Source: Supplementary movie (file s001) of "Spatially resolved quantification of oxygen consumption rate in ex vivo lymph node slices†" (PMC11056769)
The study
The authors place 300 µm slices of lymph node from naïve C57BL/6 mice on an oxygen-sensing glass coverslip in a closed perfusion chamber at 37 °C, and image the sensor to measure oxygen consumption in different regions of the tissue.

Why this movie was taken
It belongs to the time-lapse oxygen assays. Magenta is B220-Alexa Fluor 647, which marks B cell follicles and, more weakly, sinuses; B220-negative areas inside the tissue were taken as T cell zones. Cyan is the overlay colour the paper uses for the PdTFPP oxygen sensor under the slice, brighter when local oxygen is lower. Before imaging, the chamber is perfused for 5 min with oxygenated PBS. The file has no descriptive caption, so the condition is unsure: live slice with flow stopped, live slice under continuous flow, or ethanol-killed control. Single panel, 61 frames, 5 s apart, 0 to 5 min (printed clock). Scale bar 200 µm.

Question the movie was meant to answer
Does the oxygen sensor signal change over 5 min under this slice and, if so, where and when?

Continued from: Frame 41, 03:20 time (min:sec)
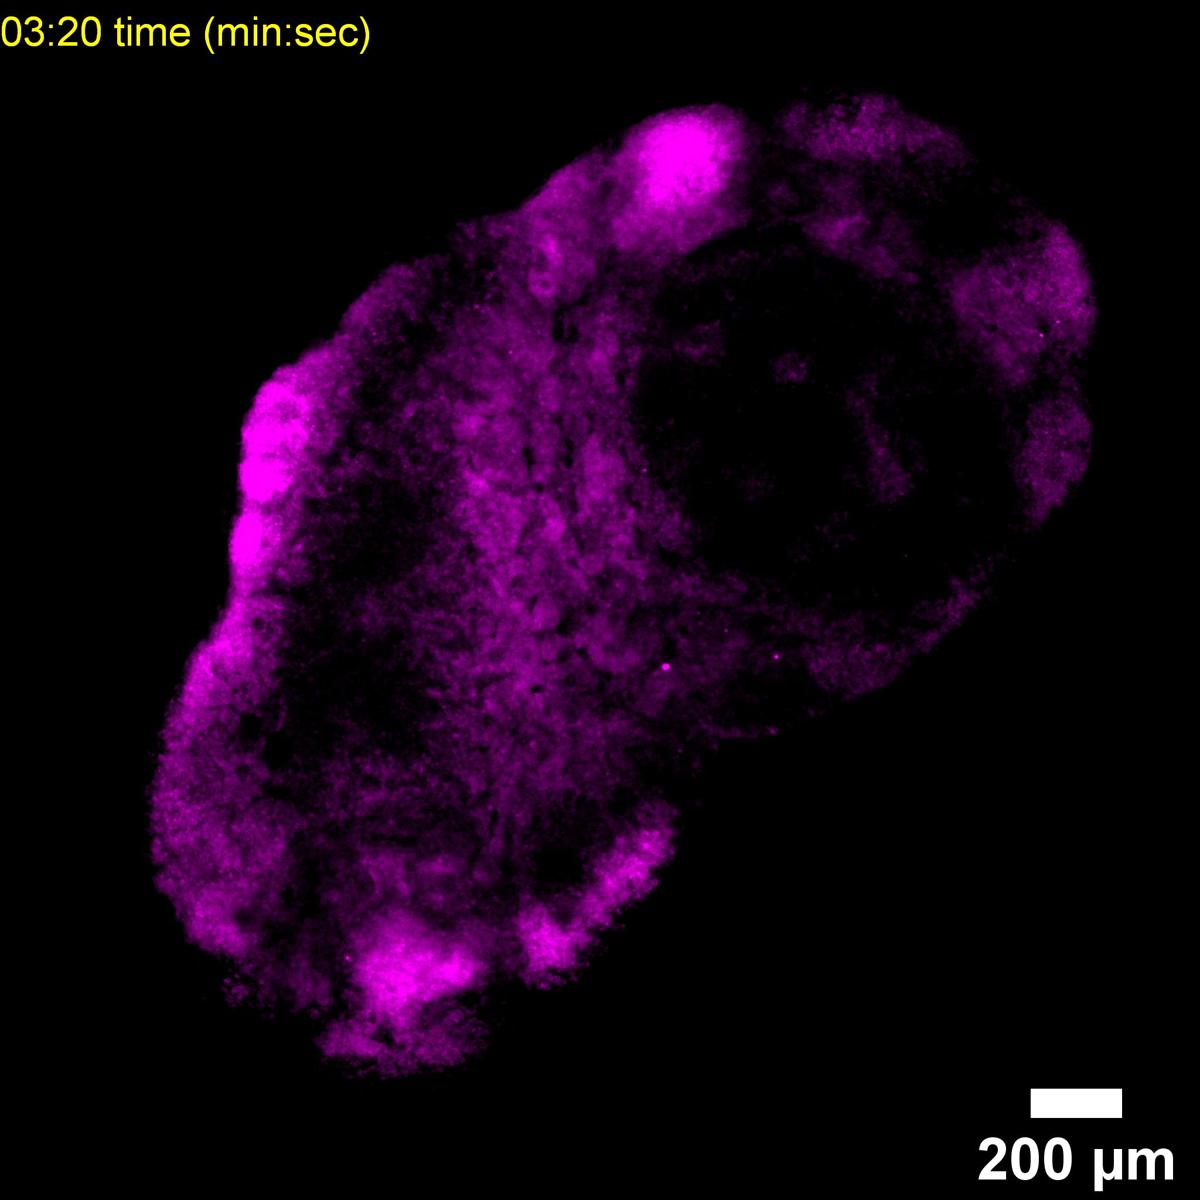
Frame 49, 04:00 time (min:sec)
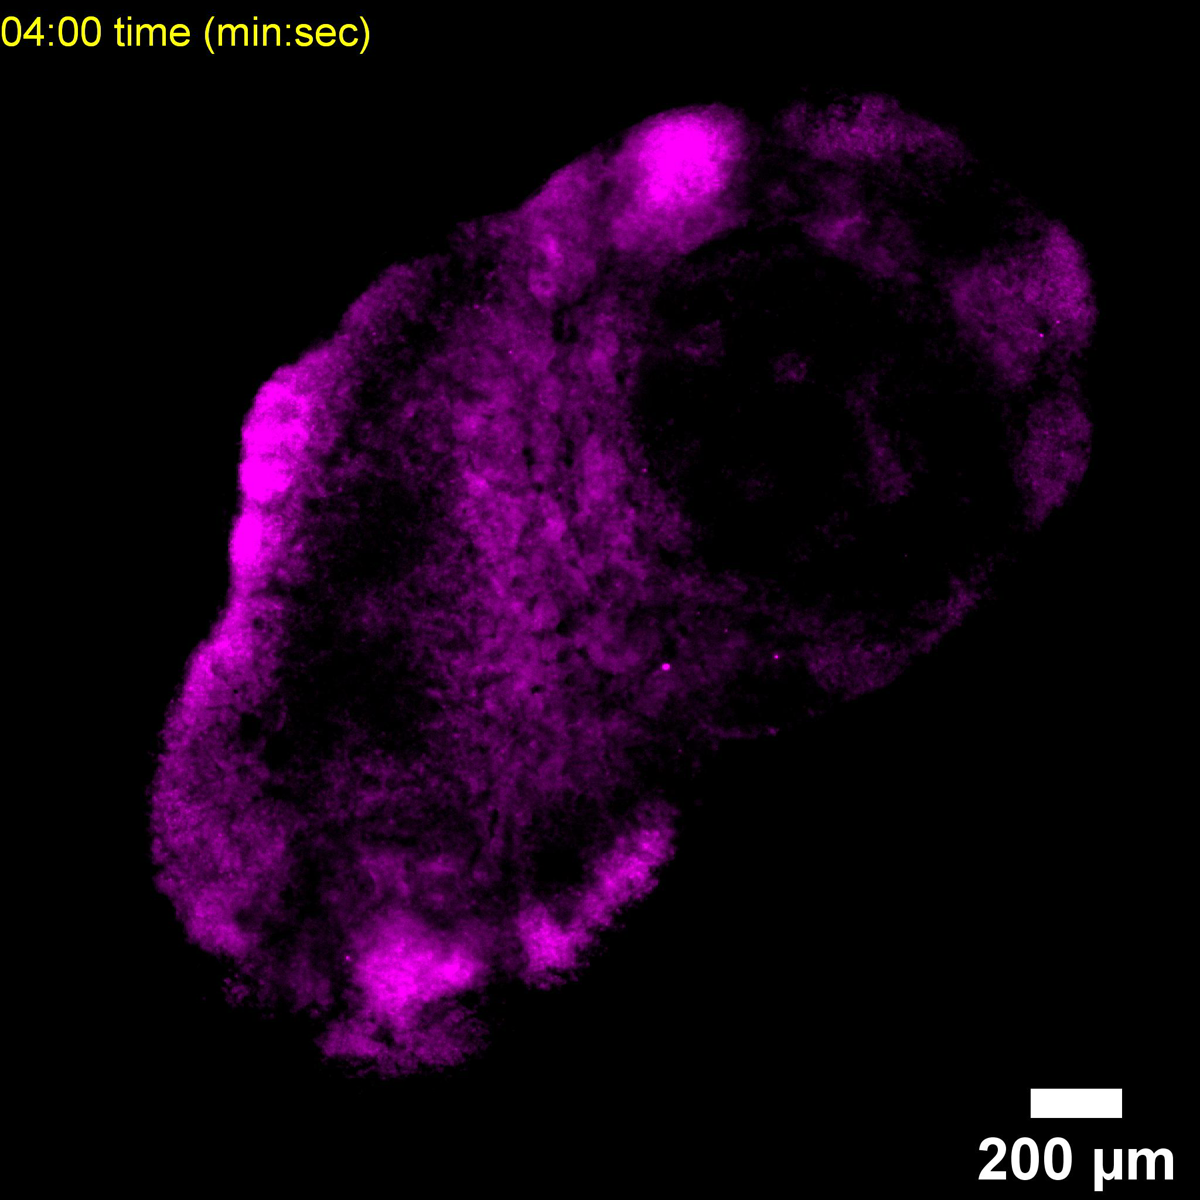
The slice still causes no visible fall in oxygen at the sensor from 3:20 to 4:00. PdTFPP signal stays absent beneath the follicles, the B220-negative areas and the middle band, with no difference between the tissue interior and its edges.

The interior is where a loss should show first, because cells near the edge can also draw oxygen sideways from the medium. The study's two other filmed slices behave this way: signal begins within each lobe and reaches the B220-bright rim late or not at all. The absence of signal even beneath the large B220-negative core of the rounded lobe therefore counts more than its absence at the edge, and after 4 min it counts against live cells respiring without resupply. Ethanol-killed cells, whose mitochondria would no longer reduce oxygen, or live cells under continuous flow remain the likelier explanations, and this interval does not separate them.

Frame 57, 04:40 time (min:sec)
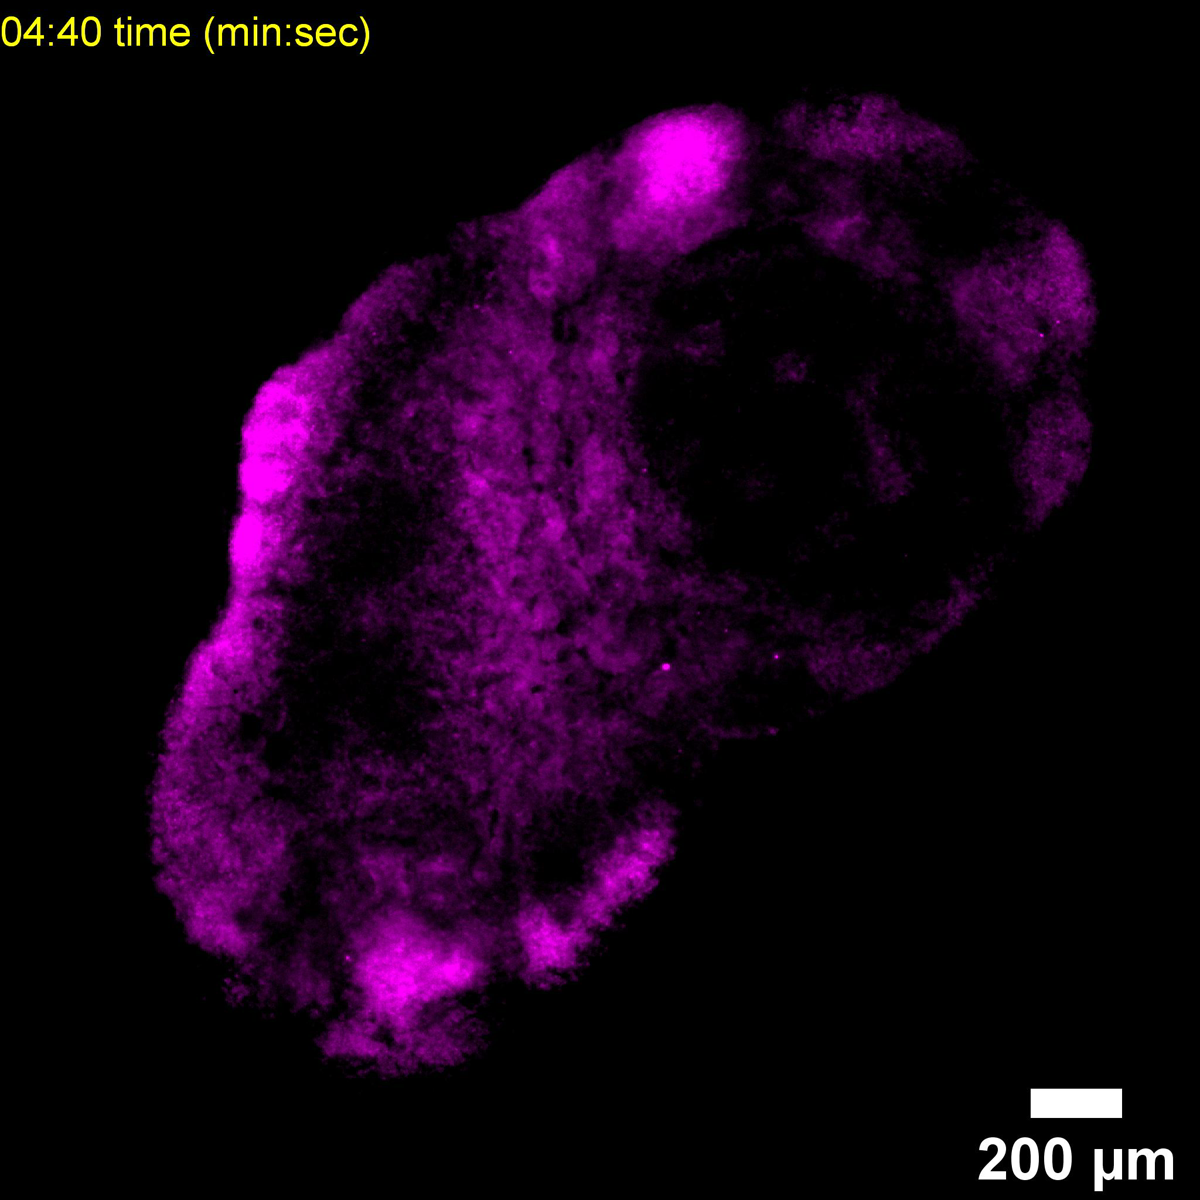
The slice still causes no visible fall in oxygen at the sensor from 4:00 to 4:40: PdTFPP signal stays absent beneath the follicles, the B220-negative areas and the middle band. With only seconds left of the 5 min assay, a late onset after a long delay has almost run out of time. Oxygen at the tissue's lower face has probably stayed near its starting level because killed cells were not using it or because flow replaced what living cells used.

One limit applies to all these intervals. No region of this movie ever shows PdTFPP brightening, so the movie alone does not prove that its sensor and display would reveal a modest oxygen loss. The study's two other filmed slices show that the method can: from an equally dark start, strong signal builds beneath most of their B220-negative tissue. Whether all three share one display scale is not stated, so a small loss here remains possible, but one as large as theirs is unlikely. B220 cannot help, since a surface protein can remain stained on cells that no longer respire.

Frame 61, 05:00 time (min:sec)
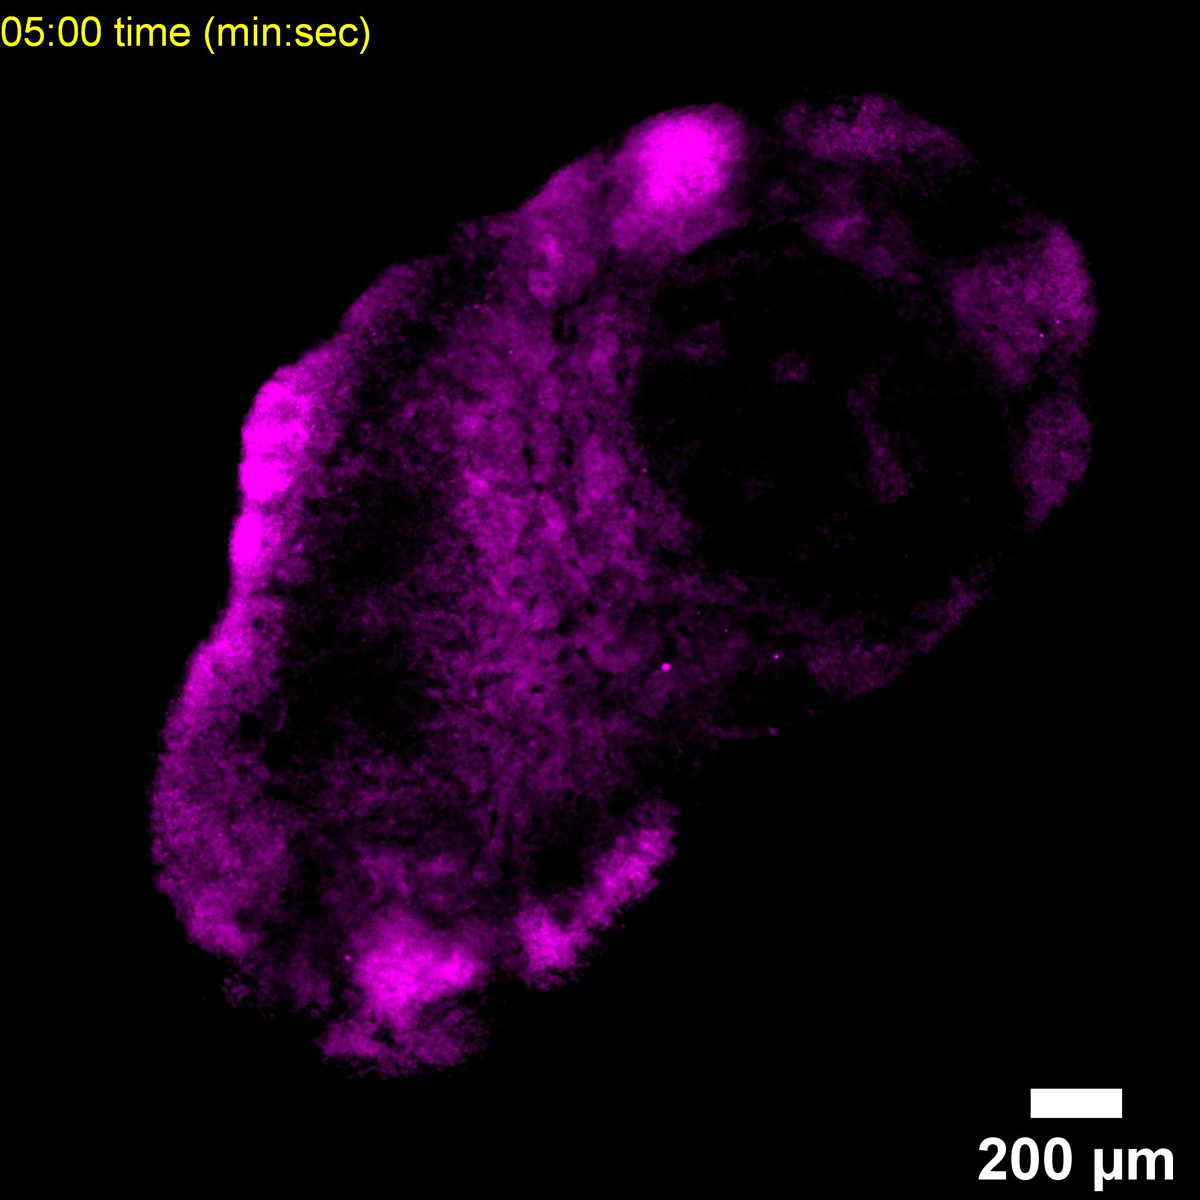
The slice ends the 5 min assay without a visible fall in oxygen at the sensor. From 4:40 to 5:00 no PdTFPP signal appears beneath the follicles, the B220-negative areas or the middle band, so the movie's answer is no detectable change, in any compartment, at any time. The only trend over the 5 min is a dimming of the B220 stain by about 11%, probably bleaching rather than loss of B cells.

If the display is as sensitive as in the study's two other filmed slices, oxygen consumption at the lower face was either negligible, as in ethanol-killed cells with inactive respiration, or balanced by continuous flow over living cells. A live slice with flow stopped is the least likely of the three, though not excluded. The lack of contrast between interior and edges does not help to choose between the other two, since a modest gradient would not be displayed. The movie therefore gives no basis for saying that B cell and T cell zones respire equally, only that no difference was displayed.

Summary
A lymph node slice packs lymphocytes densely, and living ones draw oxygen through mitochondrial respiration. Without blood flow, oxygen reaches them only by diffusion from the medium, and the sealed glass face is the hardest place to supply. PdTFPP there should brighten as respiration outpaces supply, because less oxygen is left to quench it. The dye is strongly quenched at high oxygen: in polystyrene its lifetime is about 36 times longer without oxygen than at 21% (PMC6021951).

B220 marks B cell follicles along the outer cortex. The weaker middle band is probably medullary cords and sinuses, and the B220-negative areas between would count as T cell zones. From 0:00 to 5:00, no PdTFPP signal appears beneath any of them, so the slice causes no displayed oxygen loss. B220 dims by about 11%, probably through bleaching, while the tissue moves by less than 2 µm.

Killed cells that no longer respire, or flow replacing what living cells use, would explain this best. Two other slices filmed in this study, also dark at first, gain strong sensor signal within 10 to 40 s, so living tissue with flow stopped is the least likely condition here, provided the sensor is displayed as sensitively. The persisting B220 pattern says nothing about viability.

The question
The movie answers this: no sensor change is displayed under any compartment, in any of the 61 frames. "Where and when" therefore has no positive answer.

The two other filmed slices show that the method can reveal a loss. Their signal begins within each lobe, mainly beneath B220-negative interiors, and reaches B220-bright rims late or not at all. Distance from the edge could produce that order as well as cell type, so it does not by itself rank T cells above B cells. Their conditions are unlabelled; live tissue with flow stopped fits both.

The movie cannot say why this slice differs. Ethanol-killed tissue and live tissue under continuous flow would look alike: the other slices show no tissue signal just after perfusion, so flow can apparently hide respiration. A modest loss below the display's black level also remains possible. Stopping the flow over this same slice would separate the two main explanations.

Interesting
1. Follicles differ strongly in B220 signal: those along one cortical side, and one where the rounded lobe joins the rest, are so bright that they partly saturate, while those around the rest of the rounded lobe have less than half that signal. B cell density could differ, but antibody access or cutting depth is at least as likely. Confidence is high for the difference, low for the cause. Staining CD19 and nuclei in cleared slices would test it.

2. The rounded lobe has a B220-negative core, roughly 0.9 by 0.7 mm, partly ringed by B220-positive cortex and containing faint B220 islands. It resembles a deep cortical T cell unit. High endothelial venules lie mainly in T cell zones and between follicles (PMC12672535), so the islands may be B cells in transit near them, though the largest, some 0.3 mm long, could be a strand of neighbouring B cell tissue. Confidence is moderate for the unit, low for the islands. CD3, CD19 and PNAd staining would test both.

3. The middle band contains small unstained gaps, some elongated, perhaps vessel or sinus lumens that could let medium in and ease local oxygen supply. Confidence is low. LYVE-1 and CD31 staining, with dye perfusion and oxygen mapping in live slices, would test this.

